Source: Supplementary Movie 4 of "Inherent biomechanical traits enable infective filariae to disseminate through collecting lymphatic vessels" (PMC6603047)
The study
The authors fluorescently label infective third-stage (L3) larvae of Litomosoides sigmodontis, a filarial nematode of rodents, inject them into mouse skin and film their behaviour in the living tissue.

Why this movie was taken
It is part of the intravital imaging of larvae in the ear. In an anaesthetised BALB/c mouse, ventral skin and cartilage are detached from the proximal and central ear, exposing the dorsal dermis under clear solution. Larvae are injected into the dermis at the intact ear tip. Red: TRITC-labelled larvae. Green: antibody staining, most likely of collagen IV, which marks the basement membranes of vessels; the movie's own caption does not name the stain. Single view, fluorescence stereomicroscope. The printed clock runs from 0 to about 14 min 42 s over 124 frames. Magnification differs between the first and last frames although both bars read 250 µm, so treat the scale with caution.

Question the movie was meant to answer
How do individual larvae behave in the exposed ear dermis over time, and where does each one go?

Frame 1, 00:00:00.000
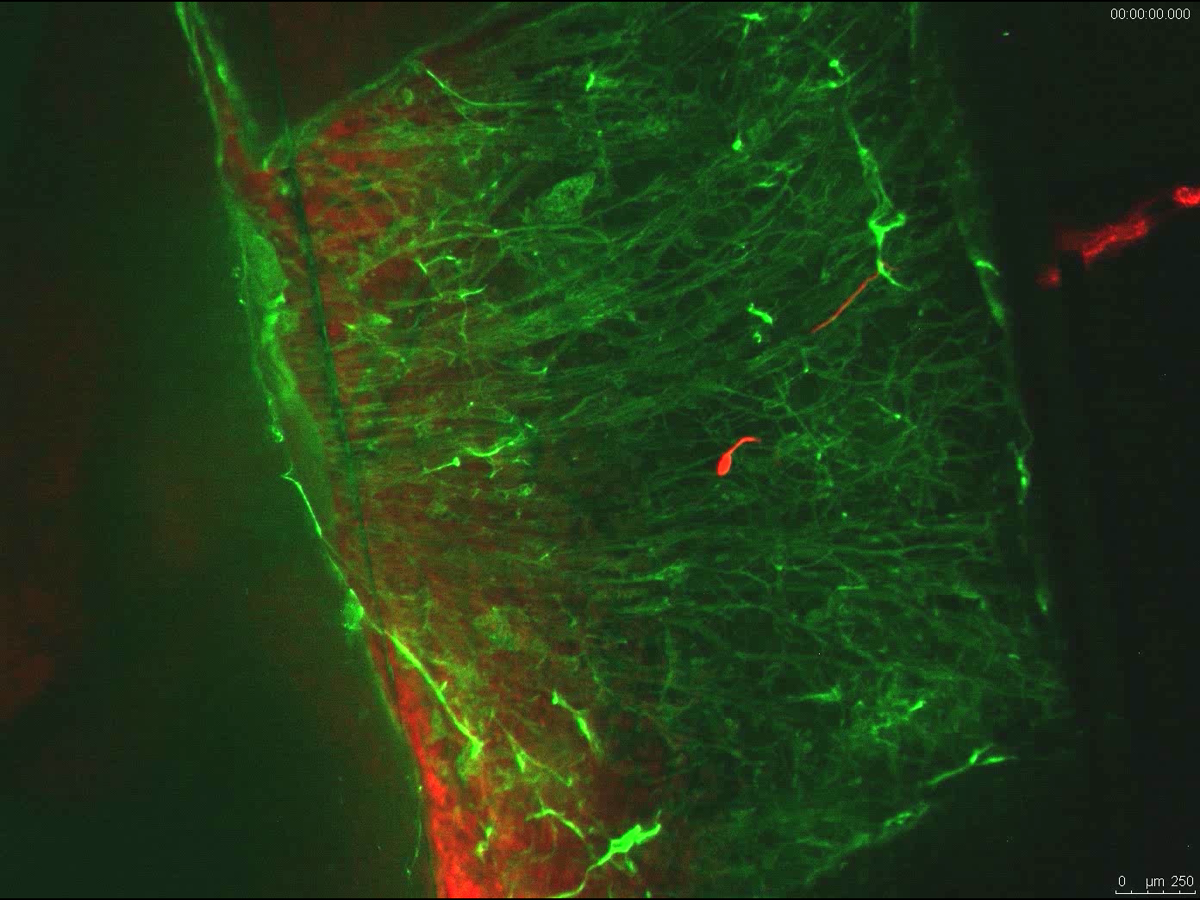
Infective *L. sigmodontis* larvae are being filmed in the dermis, the tissue they must cross after a mite bite before, as other work indicates, they enter lymphatics on their way to the pleural cavity (PMC5438187). A nematode larva moves by contracting longitudinal muscles against a pressurised body cavity and flexible cuticle, so it needs surrounding matrix to push on. TRITC marks the worms. The other stain, probably collagen IV, shows a fine fibrous meshwork and brighter, branched segments that are probably vessel basement membranes. Collagen IV surrounds lymphatics, blood vessels, nerves, muscle fibres and fat cells alike; in ear dermis they have been told apart by close-up shape and valves (PMC3581585), which this magnification does not resolve. The experiment asks whether each larva wanders, stays, or enters a particular structure.

At the start, two larvae already lie in the exposed dermis. One is stretched out nearly straight, with one end overlapping a branched, strongly stained segment; in a single view it could be inside, touching, or passing above or below it. The other is bent, with a compact, bright end, probably coiled or turned along the viewing axis. More TRITC signal lies beyond the dermal window's margin, perhaps larvae still near the injection site. The diffuse signal at the opposite edge has no worm shape, so it is probably background or free dye. One frame cannot yet show movement or direction.

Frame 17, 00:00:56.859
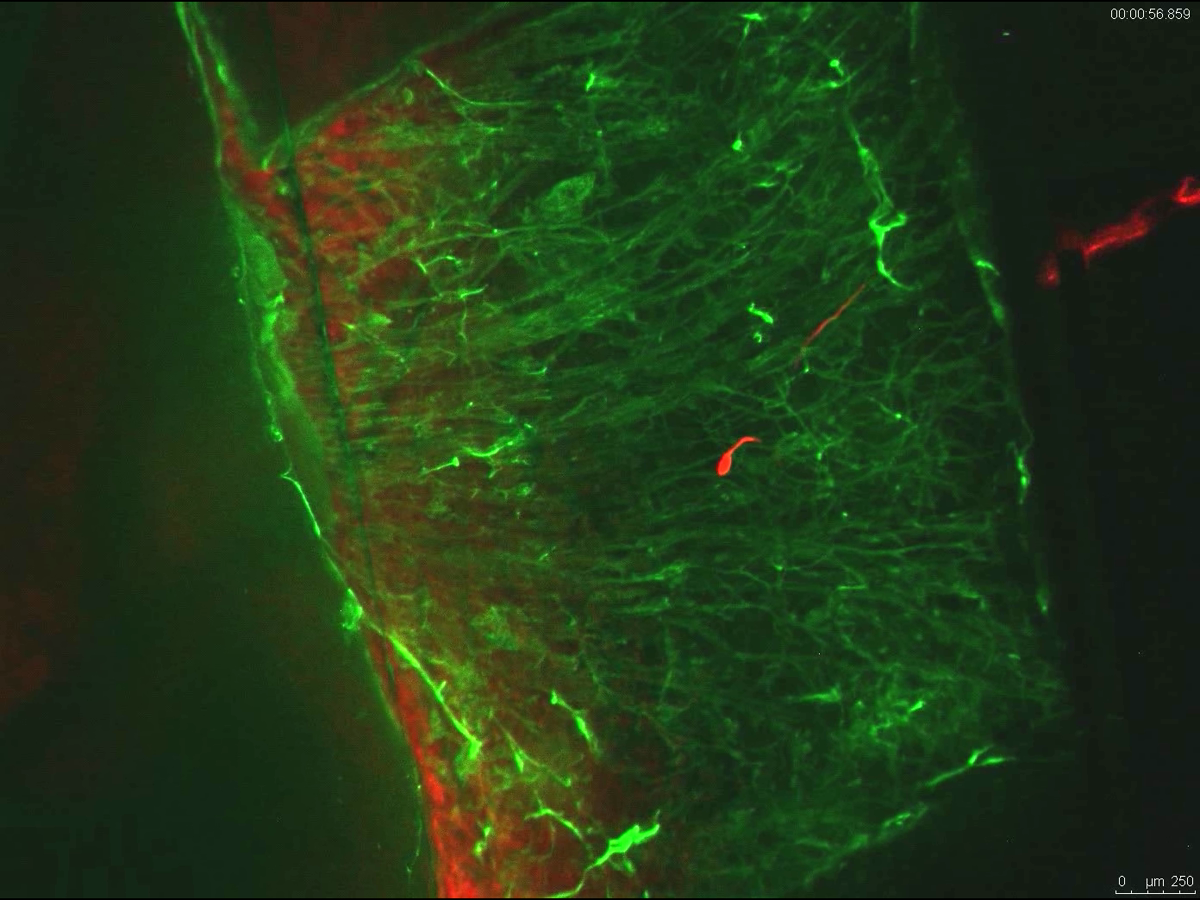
The straight larva makes one short forward slide and then stops, while its bent neighbour never moves. It slides along its own axis, away from the branched, probably vascular segment and toward the middle of the exposed dermis. The lower end advances within about 7 seconds and the upper end clears the segment by about 11 seconds. Both shift the same way by about a quarter of the visible length, so the larva has travelled rather than just stretched. For the remaining 45 seconds both ends hold their place. The stained network stays still throughout, which rules out tissue drift.

Its path nearly follows its own body line, as expected if muscle waves push the worm against surrounding fibres, though individual waves are not resolved. The advancing end looks fainter, so it has probably dipped slightly out of focus. The end that overlapped the segment is now clear of it, so nothing here shows entry into that structure. A quick slide followed by rest fits intermittent, burst-like crawling.

The bent larva keeps its shape and position; it may be resting, trapped or injured. Beyond the margin, the TRITC-positive material changes shape slightly without advancing, perhaps larvae flexing in place.

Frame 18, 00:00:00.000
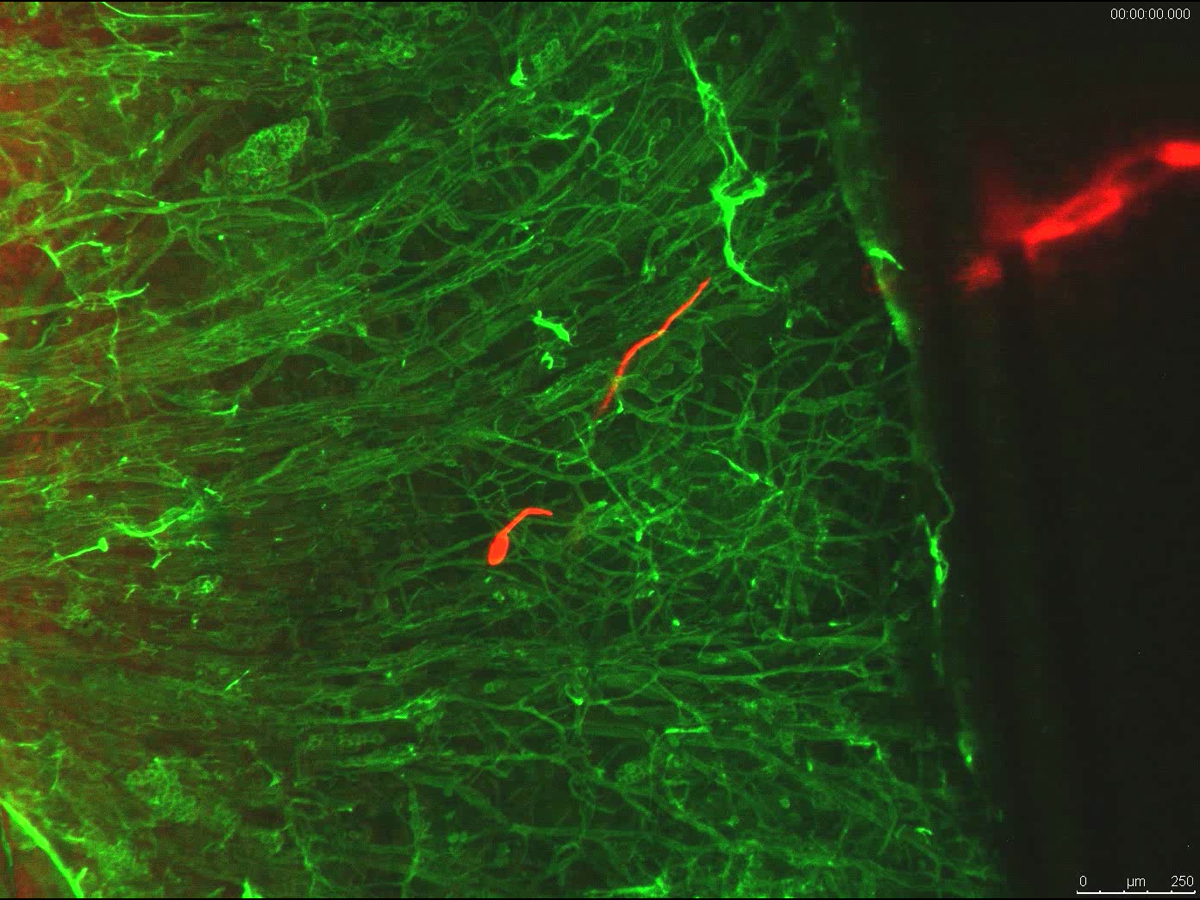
Neither dermal larva has clearly moved, but the clock has restarted at higher magnification, so the time between the frames is unknown. Allowing for the zoom, the straight larva's upper end keeps its place beside the branched segment and its lower end reaches only slightly farther, so it is still paused or the gap is very short. Its body now shows a shallow S-bend, compatible with an undulating worm, and its brighter signal fits better focus. The bent larva keeps its hooked shape and position, and the TRITC-positive strand beyond the margin has not advanced. A new, faint TRITC loop sits right at the margin of the dermis, probably a third larva arriving there.

The sharper view tells more about the tissue. The cluster of packed rings is probably a fat lobule: adipocytes are each wrapped in basement membrane, which supports a collagen IV stain (PMC3581585). Many strands form branching, tube-like networks, so the fibrous meshwork is probably largely capillary and other basement membranes. The interstitial collagen the larvae push against may be mostly unlabelled. Nothing yet shows a larva inside a vessel.

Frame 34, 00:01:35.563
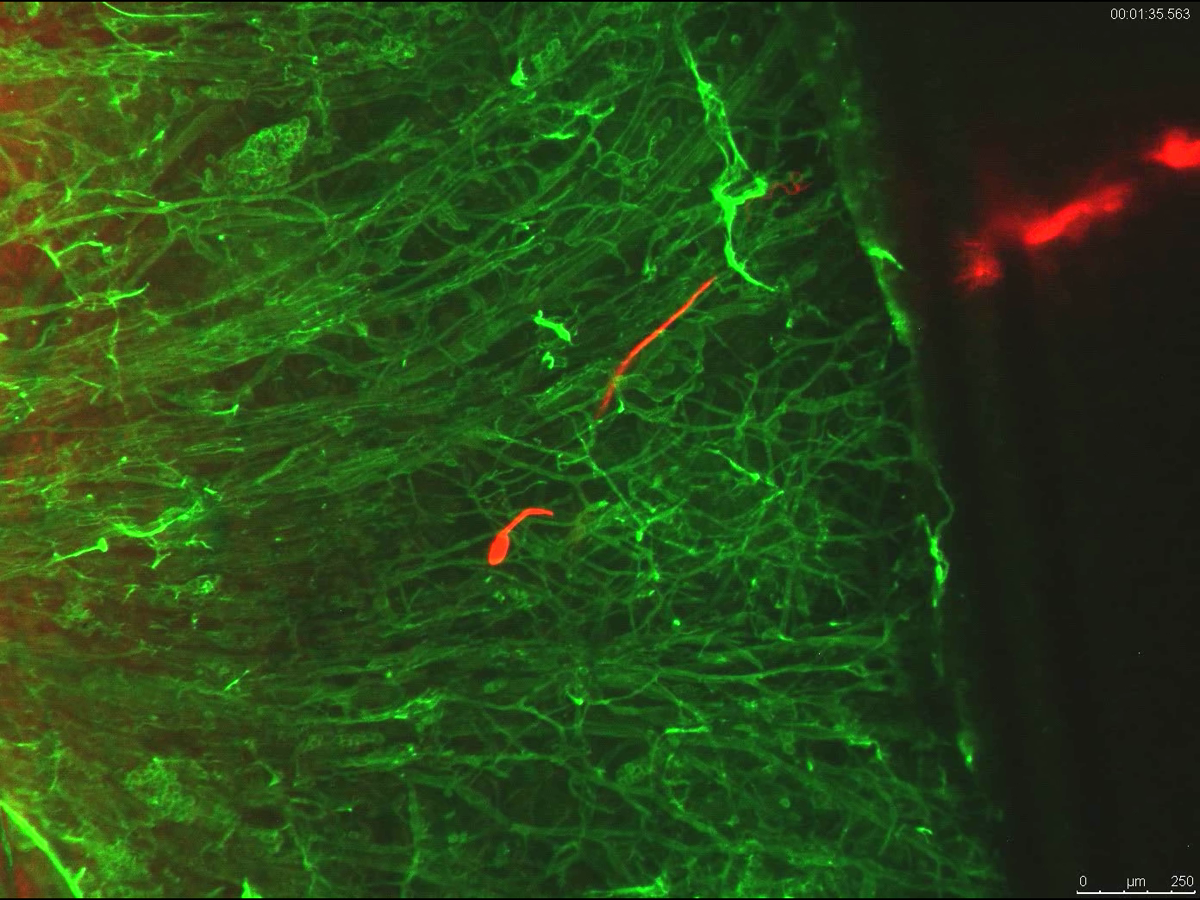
A third larva has crossed the margin into the exposed dermis and is travelling quickly toward the branched, probably vascular segment. It began this take as the faint TRITC loop at the margin and stayed coiled there for about 48 seconds. It had stretched inward by 1:06 and now lies beside the segment's knob, bunched into tight bends. In under 50 seconds it covered roughly three-quarters of the straight larva's visible length. Alternating extension and bunching suggests strong body bending against the matrix. Its faint trace may reflect depth, weak labelling or motion blur. Contact with the segment, or entry into it, is unresolved.

The straight larva lost its S-bend and became a smooth arc, with its ends almost fixed. It is therefore alive and flexing while paused. The hooked larva remains inert. Beyond the margin, a gap opens in the TRITC strand without net advance, probably larvae shifting against one another. Larvae sharing this skin thus differ greatly in activity.

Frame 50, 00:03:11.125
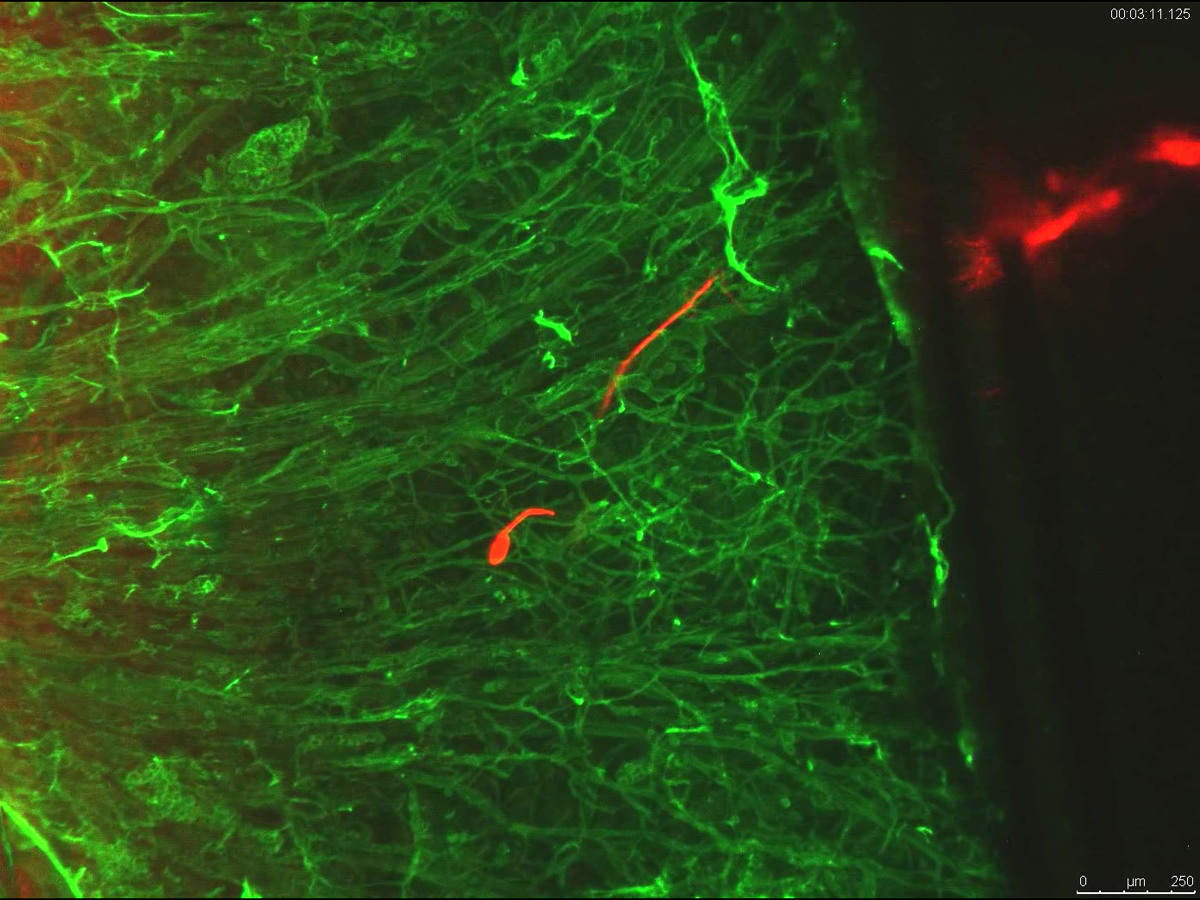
The third larva has crossed the lower branch of the branched, probably vascular segment and is now coiling against the upper end of the straight larva. After leaving the knob it lay alongside or over that branch for most of its length (1:59 to 2:11). It then pushed its front across by about 2:23 and drew the rest of its body after it. In doing so it covered roughly two-thirds of the straight larva's visible length in about 48 seconds. From about 2:35 to 3:05 it wound into a tight knot there, and by 3:11 it has opened out, draped across the straight larva's upper end with one end free. Such vigorous bending without advance may be probing for a gap in the matrix, perhaps the track left by the straight larva's earlier slide, or turning around.

Because it ran beside the branch only briefly and emerged on the other side, passing over or under looks more likely than entry, although one view cannot exclude brief contact. The overlapped straight larva does not visibly react, and the hooked one holds shape and place.

Beyond the margin, a rounded TRITC mass opened into a ring around 2:53, then lengthened, as expected of a larva coiling and uncoiling. A small side extension and a faint separate streak, new from about 2:30, may be other larvae, but neither has reached the exposed dermis.

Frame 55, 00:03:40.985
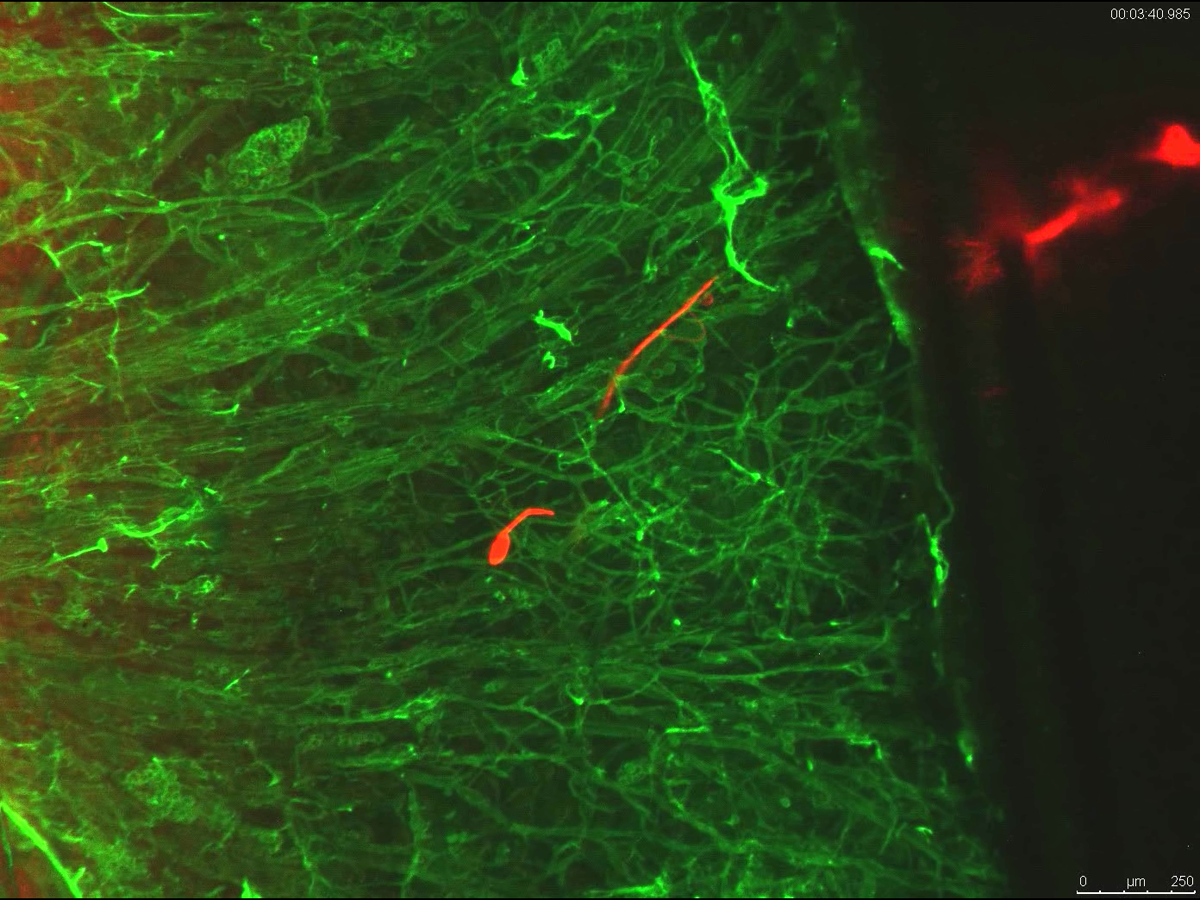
The third larva keeps coiling and uncoiling over the upper half of the straight larva, gaining only about a fifth of a body length. It changes shape between almost every image: it bunches across the straight larva around 3:17 to 3:29, reaches a free end well down that larva's side at about 3:35, and by 3:41 has one end bunched and a loose loop trailing beside the body. The larva is therefore bending actively with little progress, either searching for a gap or turning around. It has neither returned to the branched, probably vascular segment nor followed it, which further weakens the case for entry there. Its trace remains dim at this magnification, yet its full body can be followed, so it is not simply sinking out of view.

The straight and hooked larvae keep their shape and place, so close contact or overlap with an active neighbour does not rouse the straight one. Beyond the margin, the side extension draws in against the main TRITC strand and the farthest mass thickens into a blunt lump, as larvae flexing and bunching would produce, but none advances. The separate faint streak there stays fixed.

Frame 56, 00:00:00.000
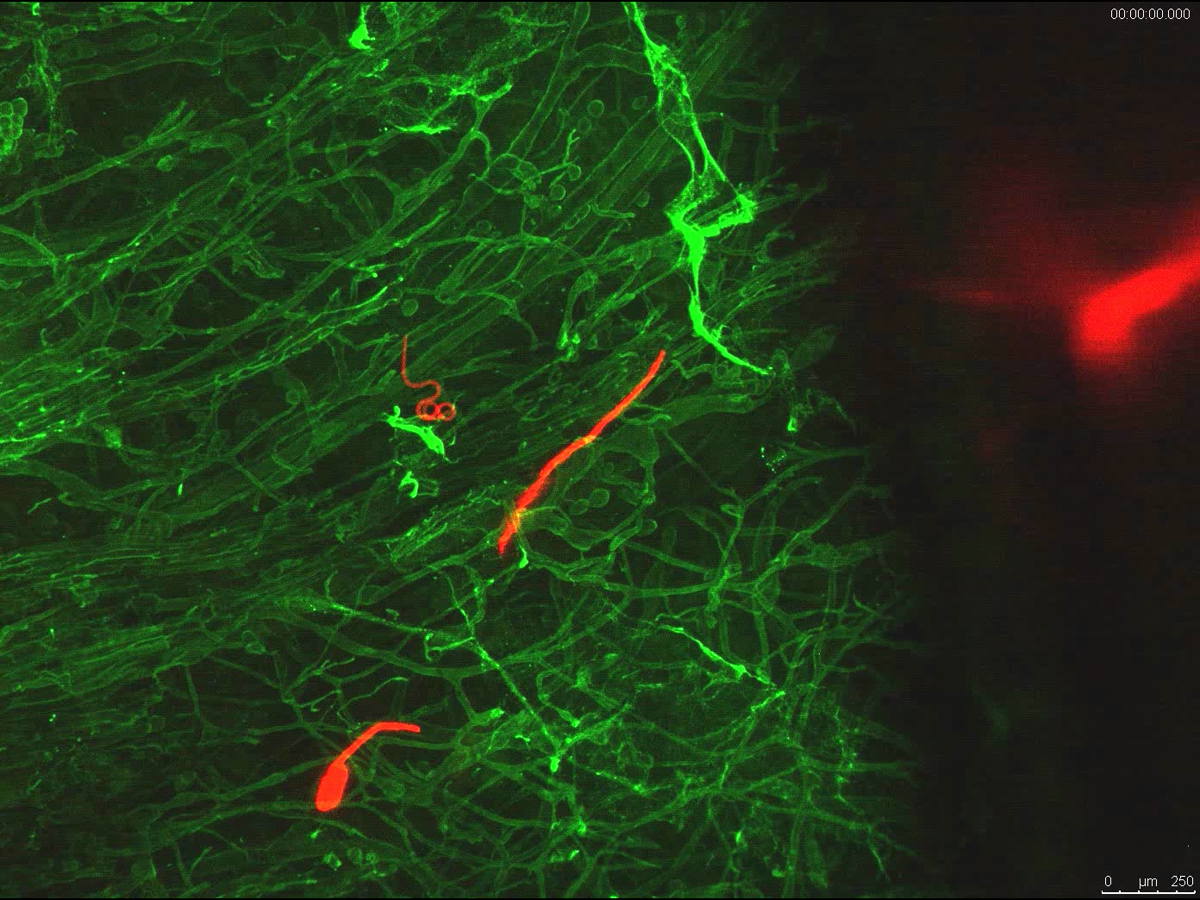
The third larva has probably left the straight larva and moved farther from the margin, where it is now strongly coiled. The coil over the straight larva is gone, and a thin, wavy TRITC-positive body with tight loops lies beside the small isolated stained fragment, nearly one body length away. The clock has restarted at higher magnification, so the crossing was not seen and its speed is unknown. Allowing for the zoom, this body is as long as the third larva was, which supports one animal without proving it. The loops suggest a flexible larva bending hard. Its trace is now sharp and distinctly brighter, so its earlier faintness came at least partly from the imaging, although it is still only about half as thick as the straight larva. It lies next to the fragment without following a vessel-like tube, so nothing shows entry.

Relative to tissue landmarks, the straight larva has barely moved, but its smooth arc has become slightly wavy, so it is still flexing. The hooked larva remains unchanged. The TRITC mass beyond the margin is too blurred to judge.

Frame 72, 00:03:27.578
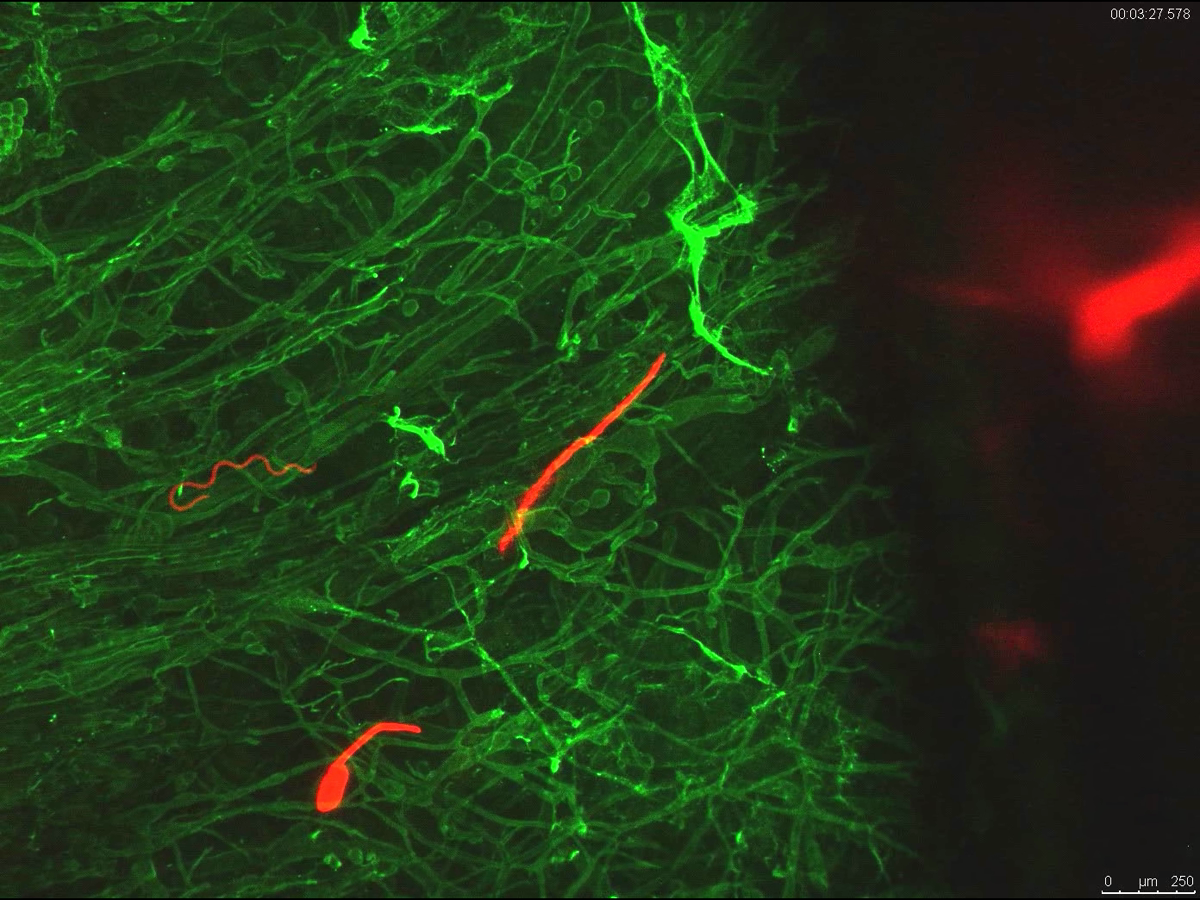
The thin, active larva is shuttling back and forth through the dermis instead of migrating steadily. It uncoils beside the small stained fragment and stretches away from the straight larva within about a minute, bunching its leading end by 1:43. By 2:22 it has returned to the fragment, where it coils again at 2:48, and by 3:27 it is out once more with its leading end hooked near the earlier turning place. Each trip covers about the straight larva's visible length, at roughly 9 µm/s if this take's scale bar is right, so its strong bending does produce travel, but little lasting progress.

Reversing twice along a similar route suggests searching, or reuse of a low-resistance space that ends in an obstacle. A track through the matrix or a lymphatic lumen could provide this, but no stained wall visibly encloses the larva.

The straight and hooked larvae hardly change. Beyond the margin, a separate diffuse TRITC patch appears from about 2:22 and strengthens without advancing, probably part of another larva coming into view out of focus, while the main strand stays put.

